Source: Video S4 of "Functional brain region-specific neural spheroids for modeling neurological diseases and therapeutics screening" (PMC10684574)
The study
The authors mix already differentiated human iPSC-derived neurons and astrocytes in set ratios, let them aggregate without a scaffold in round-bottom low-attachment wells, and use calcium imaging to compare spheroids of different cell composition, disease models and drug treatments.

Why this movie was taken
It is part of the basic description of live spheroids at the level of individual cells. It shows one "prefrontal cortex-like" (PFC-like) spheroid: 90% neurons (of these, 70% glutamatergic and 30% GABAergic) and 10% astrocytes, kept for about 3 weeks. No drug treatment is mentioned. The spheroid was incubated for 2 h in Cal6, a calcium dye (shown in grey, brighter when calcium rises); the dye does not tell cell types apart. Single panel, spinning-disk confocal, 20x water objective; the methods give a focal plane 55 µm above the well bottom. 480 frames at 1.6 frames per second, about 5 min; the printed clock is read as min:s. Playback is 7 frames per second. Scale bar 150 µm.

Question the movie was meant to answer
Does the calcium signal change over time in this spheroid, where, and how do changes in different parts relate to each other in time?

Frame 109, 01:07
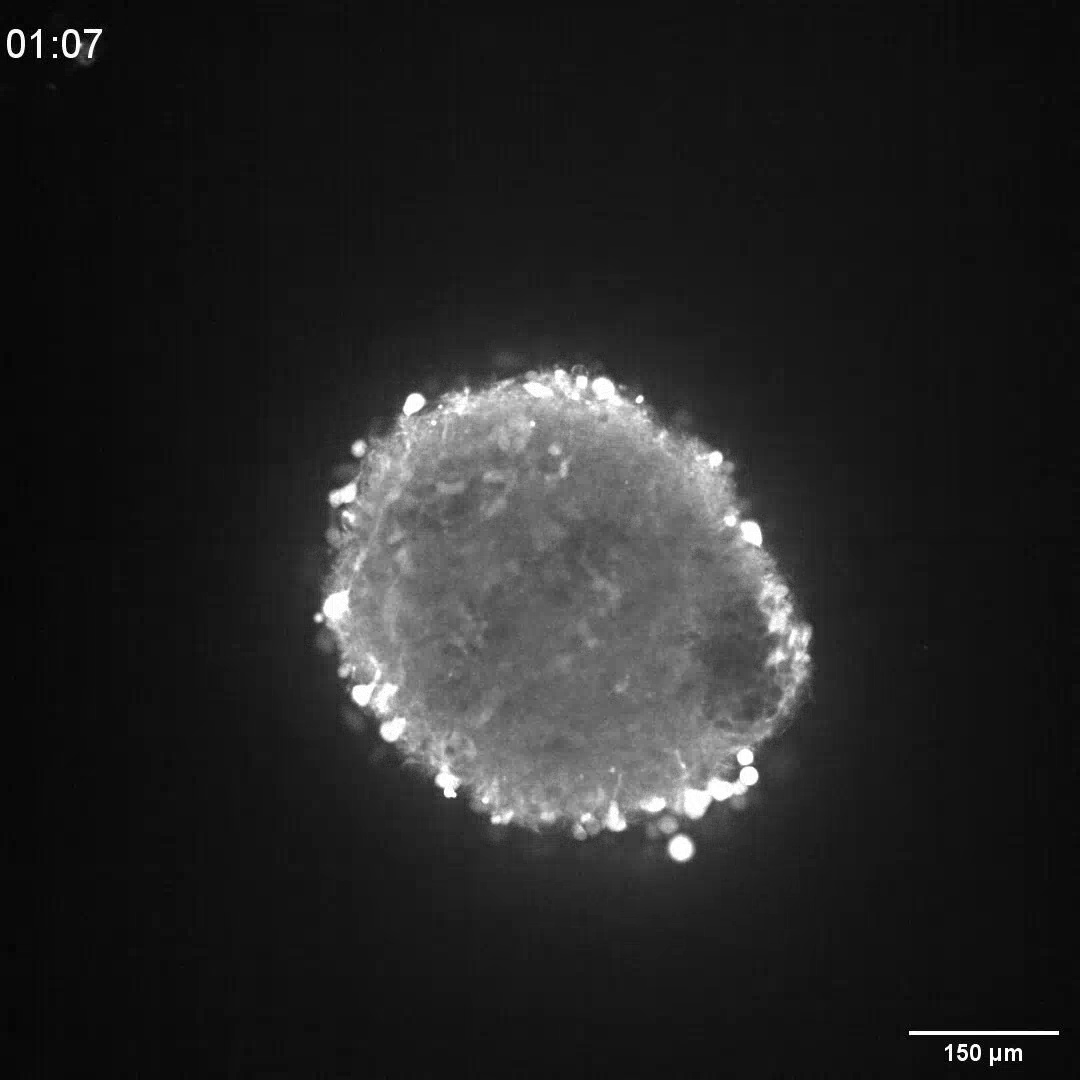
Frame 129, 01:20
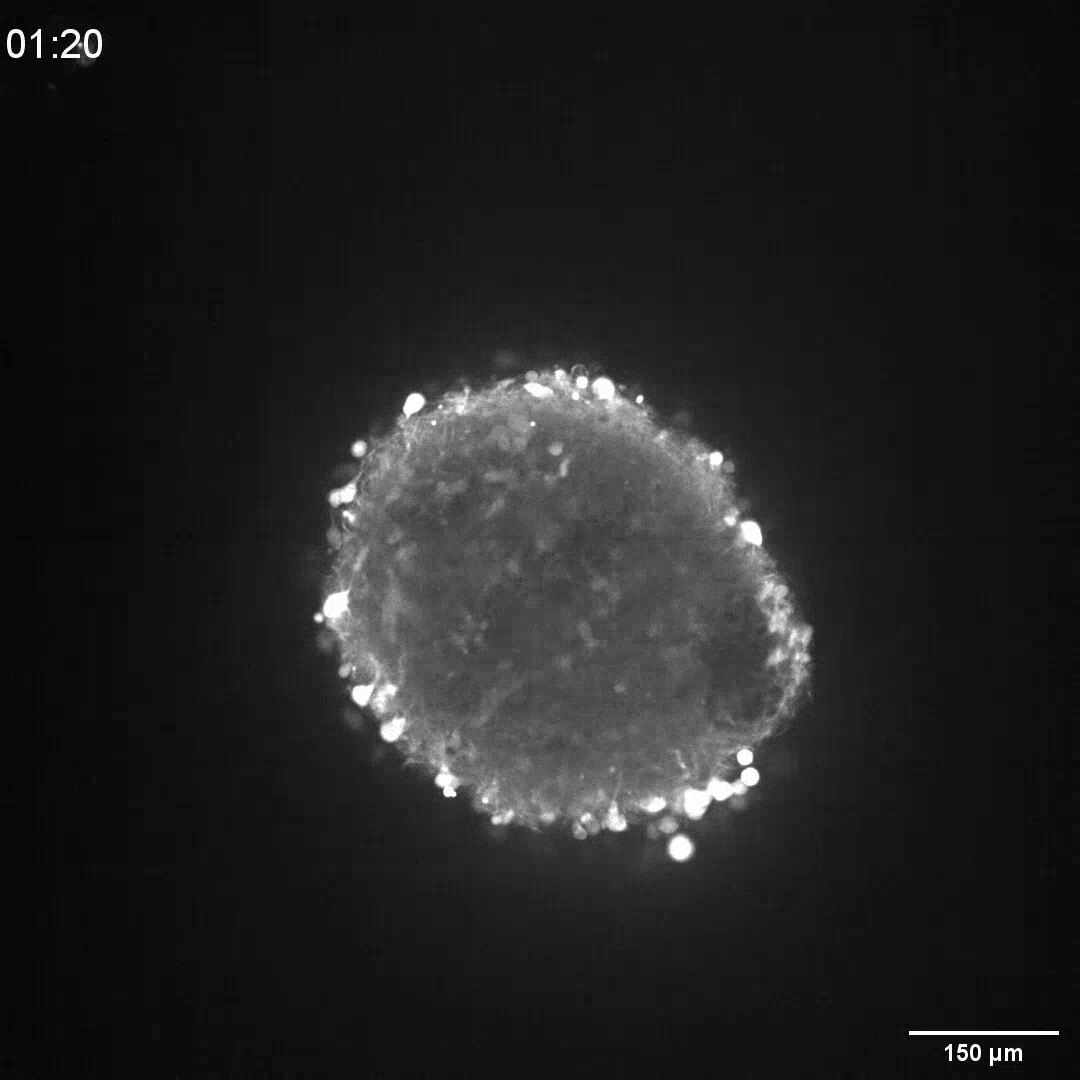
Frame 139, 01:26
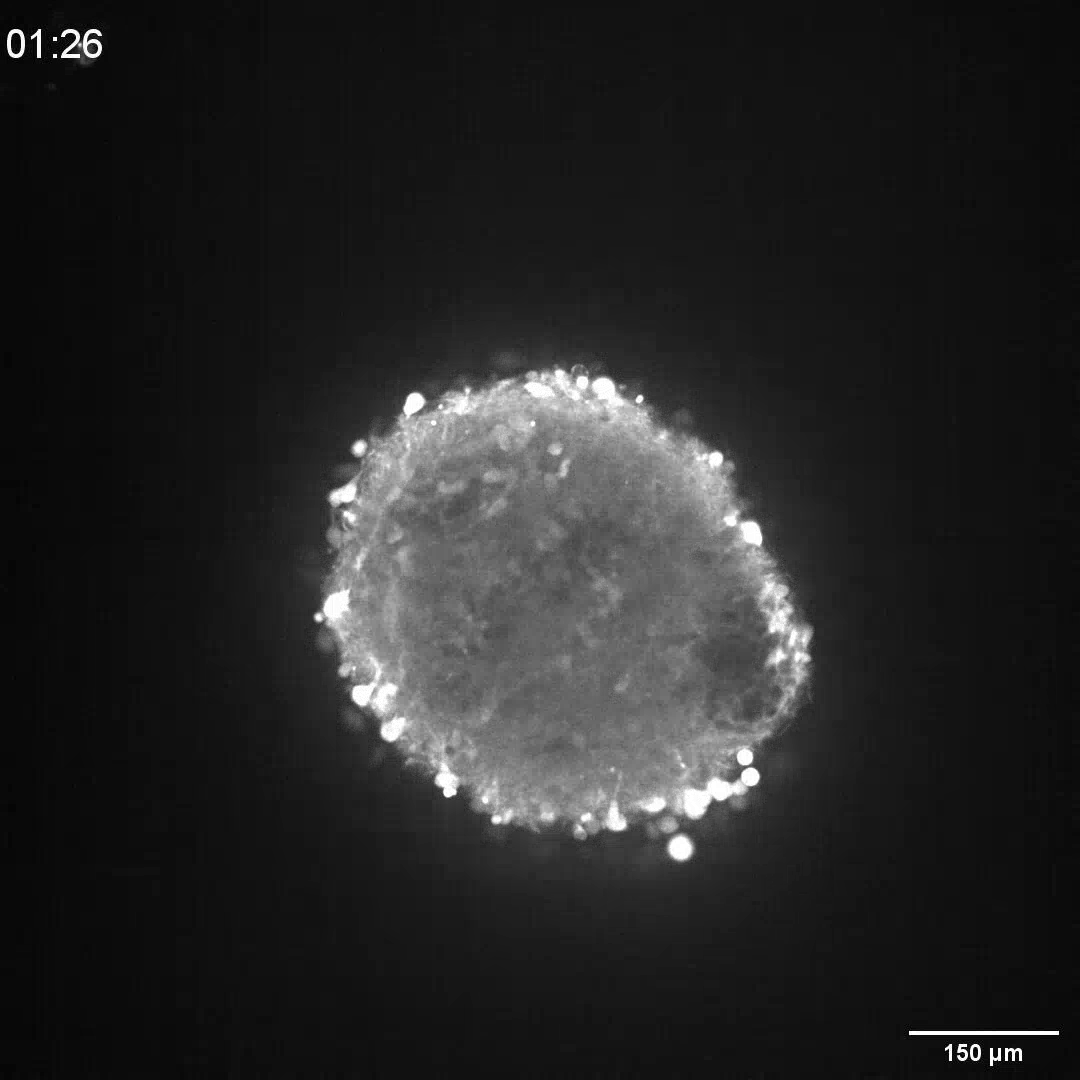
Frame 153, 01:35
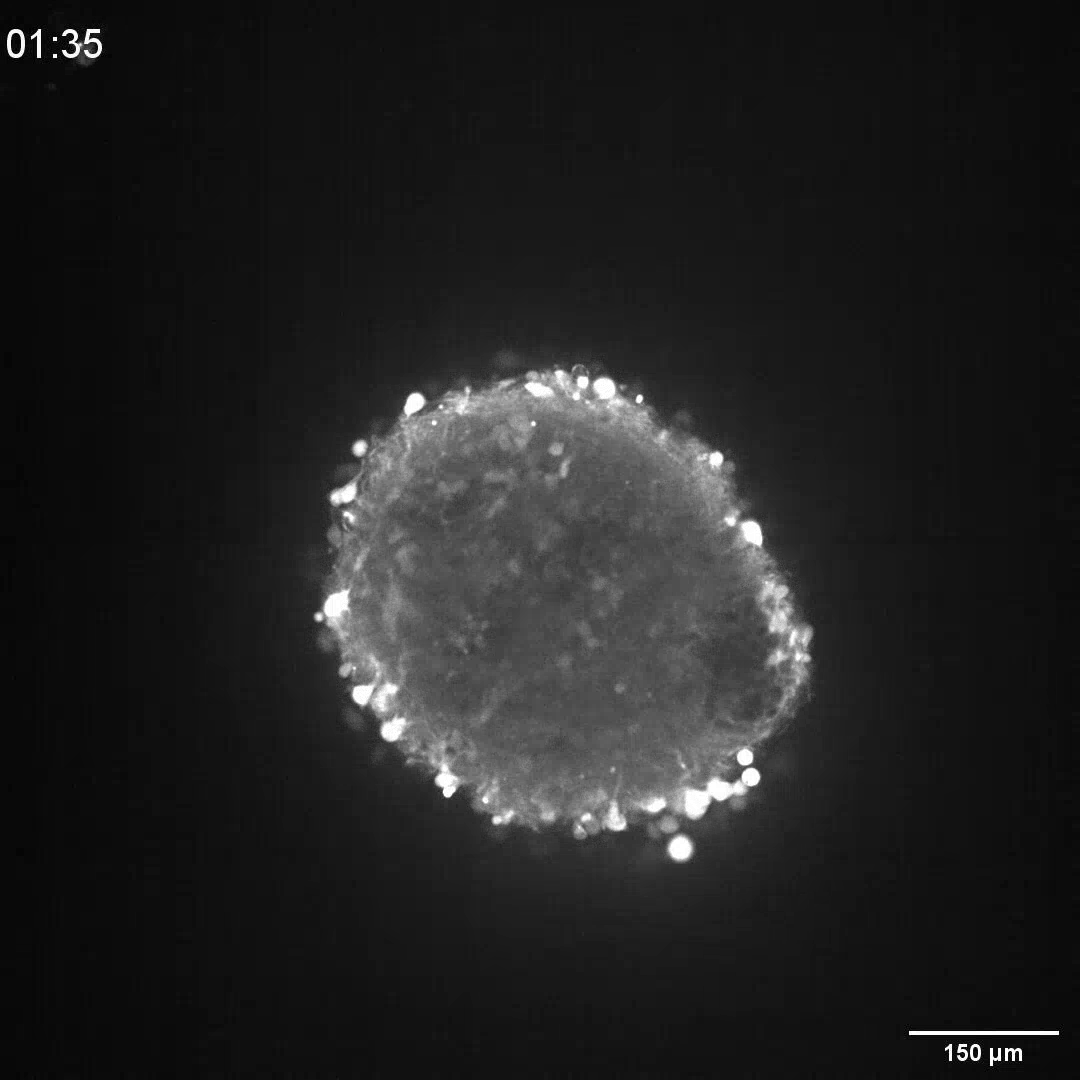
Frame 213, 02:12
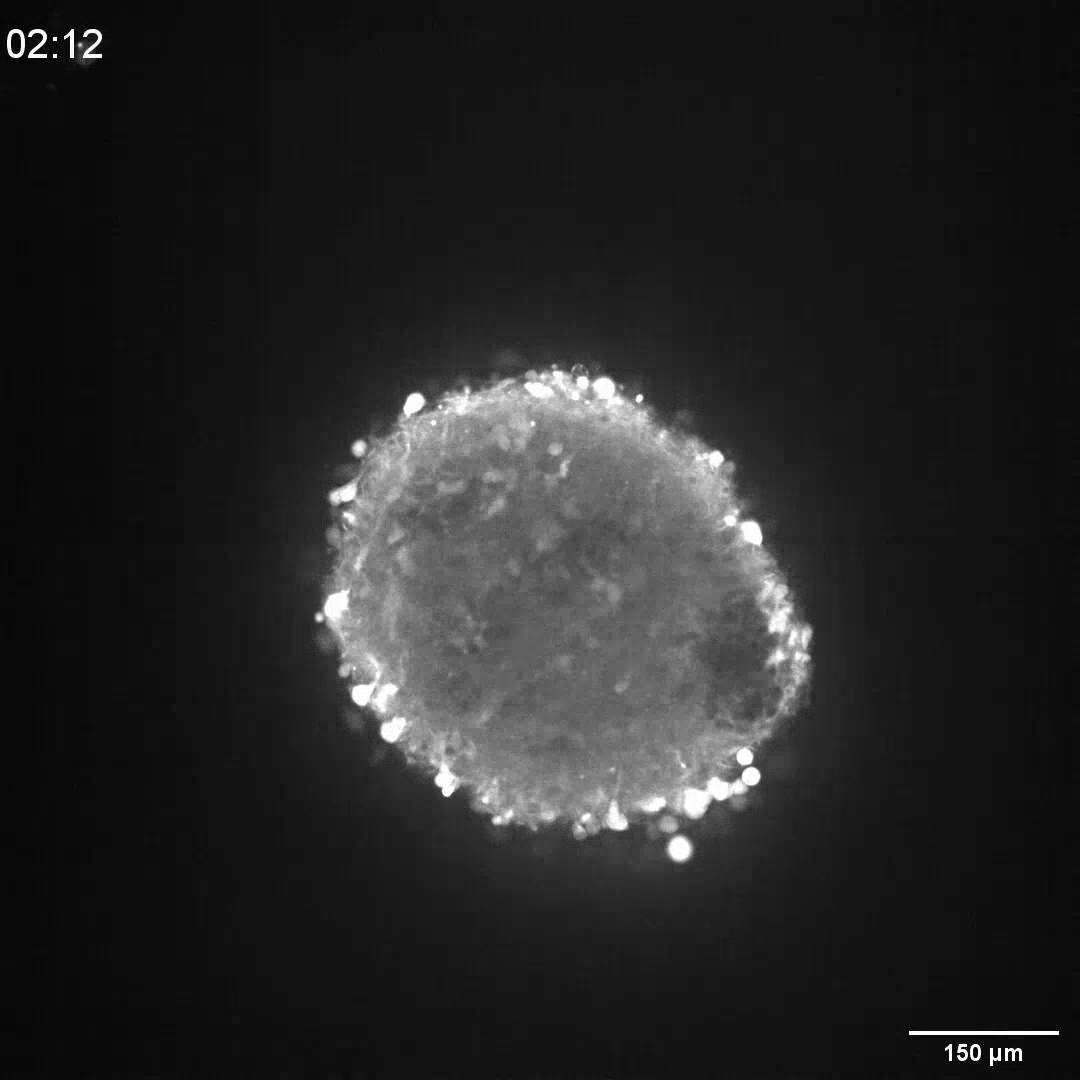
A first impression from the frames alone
One interior cell gives an outsized calcium response to a minority of network bursts, always starting with a burst. Seen: this cell rises well above its surroundings with the bursts at 00:58, 01:35, 01:49, 02:03, 02:30, 02:57, 03:29, 03:51, 04:37 and 04:46, with weaker extra rises near 02:12, 03:11 and 04:28. Each fades over about four seconds, while at most other bursts it adds little. Network bursts hardly vary in height, so the shared input does not explain which bursts recruit it. Inference: a neuron near threshold that fires extra spikes, or an astrocyte whose stores release calcium after glutamate accumulates. The locking to burst onset makes an independent oscillator less likely. Cal6 cannot identify the cell.

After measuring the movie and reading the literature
Some spheroid cells answer only selected network bursts
In a ball of human neurons and astrocytes that flashes with calcium about every 4.5 seconds, one inner spot adds a flash of its own about a second after only 15 of 65 bursts, and a neighbouring spot does so after a largely different set of 23.

What cannot be tested comes first: the dye does not identify cells, nothing was blocked, and only one spheroid shows bursts fast enough to count. Cause and cell type are therefore open, and none of the four other movies opened can repeat the test.

What is seen is clear. The spheroid bursts as a whole 65 times, about every 4.5 s. One soma-sized spot in the upper interior stands out in a residual map made without the first reader's times. After ring subtraction it adds a calcium response to 15 of 65 bursts, including all 13 the reader listed; the count runs from 12 to 18 as the threshold changes. At other bursts it follows its surroundings one for one, so no response of its own is detectable there. No off-burst response passes threshold.

Two points alter the reading. The response does not begin with the burst: half-rise comes about 1.0 s later in all 15 events. Part of that is general, since a cell joining most bursts also lags by 0.7 s. An apparent lengthening of the lag is withdrawn because it follows sampling phase equally well. And the cell is not alone: the triangular shape holds a second source, 15-20 um lower, responding to 23 bursts and sharing 7 with the first, as chance predicts. It could be a neighbour or another part of the same cell.

Burst height, interval and movement do not explain which bursts are answered. Neither source answers two bursts in a row (0 against 3.2 expected, 0 against 7.8), and inserted responses show the gap is not a detection failure. But this was noticed first and tested second. Across nine interior sources with usable counts, only these two show it, and the first would not survive correction for nine. It is a property of two sources, not of the spheroid.

The plainest account is a weakly recruited cell that needs more than one burst interval to recover. The fast decay favours a neuron over an astrocyte, whose evoked calcium peaked near 7 s in slices, while the delay keeps an astrocyte possible. Graded amplitudes meet part of the reader's refutation test, but they do not track burst height.

The source paper reports average synchrony; its PFC-like matrices contain a few poorly correlated ROIs that it does not discuss in passages found. That single cells miss network bursts, more so with more interneurons, is known from rat cultures. This is a modest new case.

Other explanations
1. Astrocyte with mGluR/IP3 store release and refractoriness, about 30%, untested. For: about 1 s delay, skipped bursts; broad unlocked transients in other spots (x 487, y 530; x 576, y 502) look glial. Against: X peaks about 2 s after the burst and halves in about 2 s; synaptically evoked astrocyte calcium peaked near 7 s in thalamic slices (PMC3314995).

2. Slow intrinsic oscillator entrained by bursts, about 13% for X; more likely for M, whose intervals are regular (mean 12.5 s, CV 0.25) and which has 2 off-burst events. X is irregular (CV 0.57).

3. Artefact of focus, drift, compression or neuropil, about 2%. No shift at events; no repeated frames; the difference map is confined to a soma-sized spot.

4. X and M as two parts of one cell: not excluded, and the reader's triangle covers both. This concerns anatomy, not the percentages above.

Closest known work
Nearest: PMC8326976 (opened at passages). Rat cortical cultures with set interneuron fractions; median burst attendance 100%, 94% and 72% with rising interneuron content. Same: single cells miss network bursts, more so with more GABA neurons (30% here). Left as new: the human spheroid, the roughly 1 s lag, and independent choice by two adjacent sources; the no-two-in-a-row rule only in those two.

PMC7581002 (opened at passages): human iPSC neuron-astrocyte spheroids, three ROIs shown synchronous; no burst-skipping cell in passages read.

PMC3314995 (opened at passages): evoked astrocyte calcium latencies near 7 s, slower than here.

PMC9208011 (opened at passages): neuron-astrocyte calcium networks; no matching result in passages read.

PMC13583218 (abstract opening only): heterogeneous recruitment during population activity in human slices. PMC4444818 (abstract opening only): astroglial calcium short-term plasticity. Neither opened.

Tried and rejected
Burst height or preceding interval selecting bursts: no relation. Movement: none. Two clean amplitude classes: not seen. Response size growing with time since the last one: rho 0.01. Lag lengthening through the movie: withdrawn, confounded with sampling phase. Uniqueness of X: rejected. Refractoriness as a general rule: rejected; cell A (x 583, y 628) has 10 consecutive pairs against 12.5 to 13.4 expected (p 0.07 to 0.16), P (x 513, y 565) has 36 against 27.8, and three other sources are at chance with 1, 2 and 8 pairs. Source C (x 541, y 665) had 0 pairs but only 1.1 expected, so it is uninformative. Several sources with 48-62 detections probably reflect imperfect ring subtraction. Slow or triangular rhythms such as B (x 504, y 666) are not captured by this detector. A first VTA analysis ran out of memory and was rerun.

